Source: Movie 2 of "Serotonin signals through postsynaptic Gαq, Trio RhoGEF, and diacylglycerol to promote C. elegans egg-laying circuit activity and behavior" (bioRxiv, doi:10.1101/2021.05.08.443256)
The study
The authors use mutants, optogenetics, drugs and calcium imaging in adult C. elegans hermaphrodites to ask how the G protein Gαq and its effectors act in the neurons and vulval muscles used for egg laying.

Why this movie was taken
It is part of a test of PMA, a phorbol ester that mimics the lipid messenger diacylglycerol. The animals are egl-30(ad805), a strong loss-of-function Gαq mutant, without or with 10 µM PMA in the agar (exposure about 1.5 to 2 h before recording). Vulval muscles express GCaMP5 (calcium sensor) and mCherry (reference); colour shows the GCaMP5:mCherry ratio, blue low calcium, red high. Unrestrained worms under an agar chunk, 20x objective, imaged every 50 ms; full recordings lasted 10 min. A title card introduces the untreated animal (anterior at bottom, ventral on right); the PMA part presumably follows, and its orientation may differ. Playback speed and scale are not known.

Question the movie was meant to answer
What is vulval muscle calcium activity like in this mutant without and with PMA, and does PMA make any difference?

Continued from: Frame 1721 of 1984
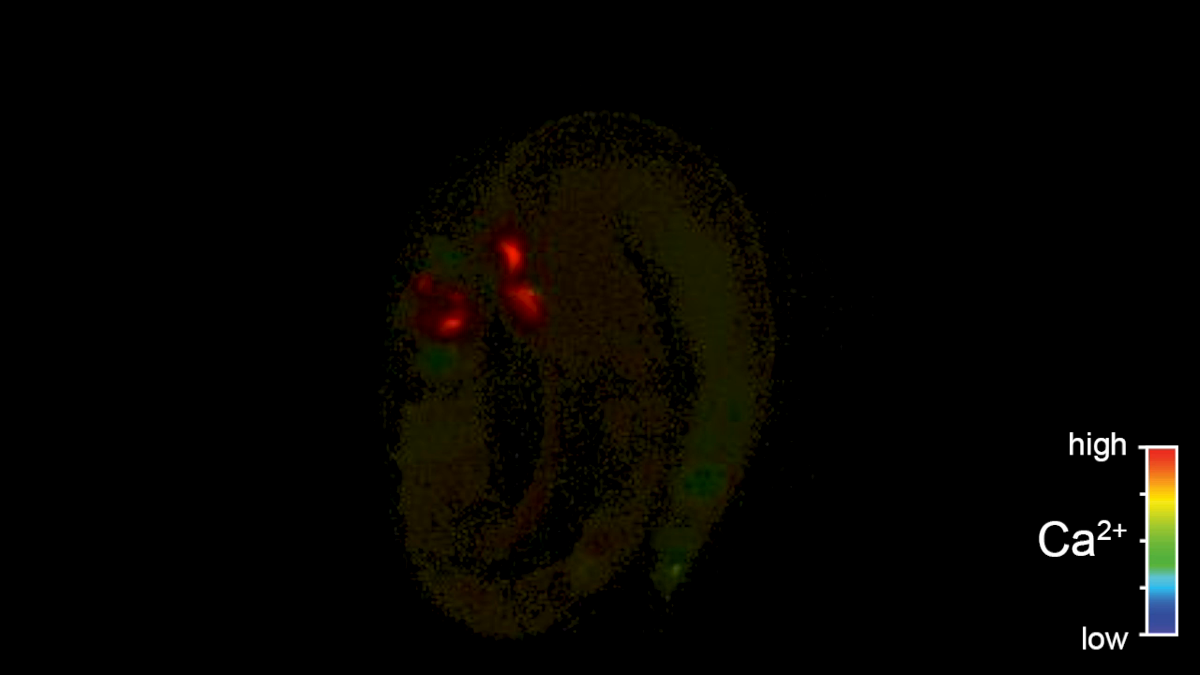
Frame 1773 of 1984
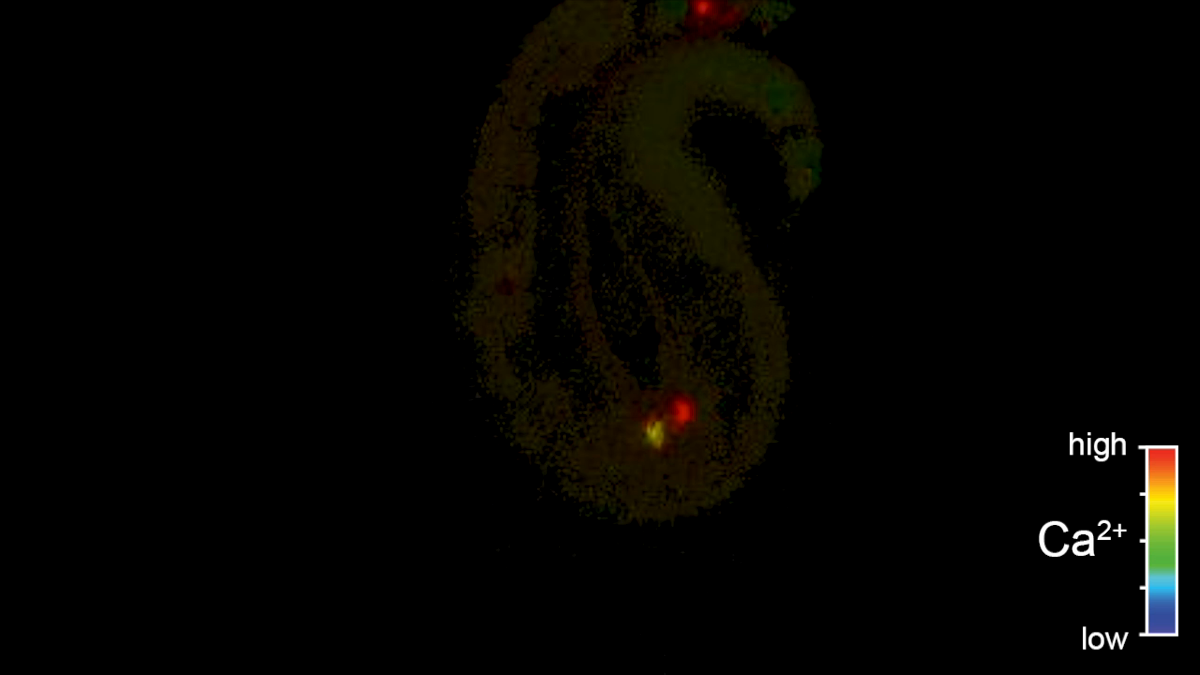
The PMA-treated mutant's anterior vulval muscles now lose calcium while the posterior ones stay high, as forward crawling carries the vulva to the inside of a deep ventral bend. The anterior group holds its high ratio at first. Its lower-ratio patch then reopens and spreads until the group has fallen to about 0.8 of the GCaMP5:mCherry scale, with the posterior group still at 0.98. The head leads away in a tight curl throughout. Both groups end up small, rounded and close together, so the anterior muscles are compact while their ratio falls. The closed-up body wall has probably compressed them passively, rather than active contraction shortening them.

A rise on entering the ventral bend followed by a fall deep inside it matches the earlier coil, as expected of a brief twitch excited at one bend phase and then cleared. The stable posterior ratio argues against a general imaging cause, though rotation could affect one group. PMA seems to leave the muscle's calcium clearance working, with excitation differing between groups. No egg is visible.

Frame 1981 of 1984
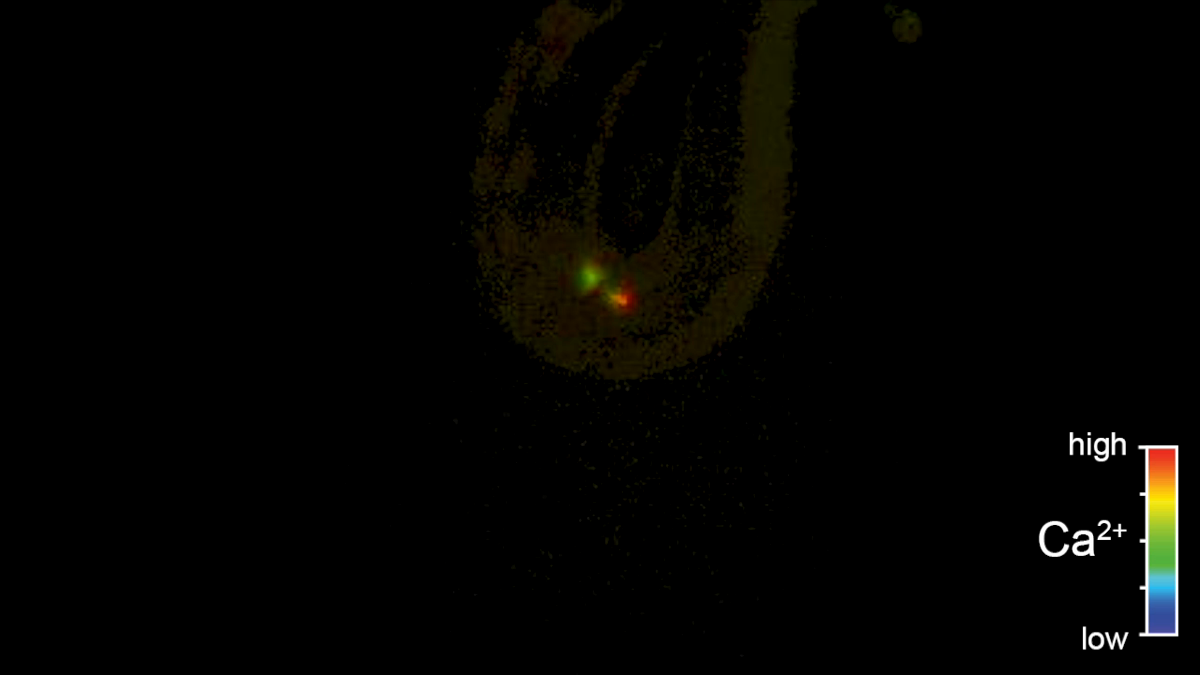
The PMA-treated mutant's vulval muscles now clear calcium to different degrees while the vulva stays inside a ventral bend. The anterior group's GCaMP5:mCherry ratio partly recovers, from about 0.8 to 0.93 of the scale, then falls steadily to about 0.6. The posterior group begins to fall slightly later and more gently, to about 0.87, starting on the side nearest the vulva and leaving its far side high. No egg is visible. The vulva slips toward the head arm of the bend, as in slow forward crawling, then returns to the apex near the end.

A decline through sustained ventral posture suggests that excitation is fading while calcium pumps keep working, although rotation or focus could contribute. It also shows that the baseline is not fixed: much of the anterior group's earlier high ratio was reversible activity. Even so, neither group reaches the untreated animal's level of about 0.4, so some excitation or a higher resting ratio in this individual may remain.

In this pair of animals, PMA comes with locomotion, changing muscle calcium and one probable vulval opening, all absent from the untreated mutant. DAG-like signalling can thus probably restore activity downstream of weak Gαq, but whether through neurons or muscles remains open.

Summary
Vulval muscles open the vulva when motor neurons excite the anterior and posterior groups together. Gαq normally promotes this in neurons and muscle, partly through DAG, which PMA mimics.

In the untreated mutant (frames 93–989), both muscle groups held a ratio near 0.4 of the GCaMP5:mCherry scale with no transient, and the body kept one shallow bend.

The PMA-treated mutant appeared at frame 1085 with high ratios (about 0.86 anterior, 0.97 posterior) and deep bends, then crawled in both directions. Its head is the end with the bright cluster beside the pharynx, which contradicts the card. Crawling forward into a ventral coil, both groups brightened (about 1261–1281), then fell to about 0.65 anterior and 0.85 posterior deep inside it (1325) and recovered. During backing, around 1501–1545, the posterior group brightened first, the anterior group filled abruptly (1521), and both shortened and parted before relaxing, a probable vulval opening without a visible egg. The anterior muscles began recovering by about 1640, rose again on entering a ventral bend (1705–1737) and fell deep inside it (1769). After a partial recovery, the anterior group fell to about 0.6 by 1981 and the posterior to about 0.87.

PMA probably strengthens transmitter release, muscle excitability or both, while timed input and calcium clearance still shape each event.

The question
The movie answers clearly for this pair of animals. Without PMA, vulval muscle calcium is low and steady, with no transient in the whole recording (93–989). With PMA, the ratio is much higher and changes with time: weaker, twitch-like rises on entering ventral bends (1261–1281, 1705–1737) and one strong, shared contraction (1501–1545). PMA therefore makes a clear difference here, and DAG-like signalling can probably restore both weak and egg-laying-type muscle activity despite the Gαq defect. The study's own text reports the same for its animals: transients rose from essentially none to about seven per minute.

The limits are one animal per condition, short excerpts, a saturated display, and possible focus or rotation effects. No egg release was seen, and the movie cannot tell whether PMA acts in neurons, muscles or both.

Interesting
1. Vulval muscle calcium follows the body bend. It rose as the vulva approached or entered a ventral bend (1261–1281, 1501–1525, 1705–1737) and fell deep inside it (1325, 1769, 1850–1981). In wild-type worms, transients also peak as the vulva approaches a ventral bend, when VA and VB motor neurons fire [PMC5142809], so PMA may restore the response to this drive. Confidence is moderate. Test by aligning ratio to local curvature over full recordings, with a calcium-insensitive GFP control.

2. The two muscle groups differed: the anterior group filled last (1521), cleared first (1589–1661) and fell furthest (1325, 1769, 1981). The shared contraction came during backing, when the bend travels from tail to head, which could explain why the posterior group led it. The anterior group may also receive weaker drive or clear calcium faster. Confidence is low, since rotation could mimic this. Test with volumetric imaging of many animals, comparing contractions during forward and backward crawling.

3. Crawling returned alongside muscle activity (from 1085–1145), suggesting that locomotor and egg-laying circuits share a DAG-sensitive step. Confidence is moderate for the association, low for the cause. The study's text says phorbol esters promote egg laying independently of UNC-13 or any single protein kinase C isoform, so the targets may be redundant or different. Test PMA in unc-13 C1-domain and combined protein kinase C mutants, with tissue-specific rescue, tracking movement and calcium together.

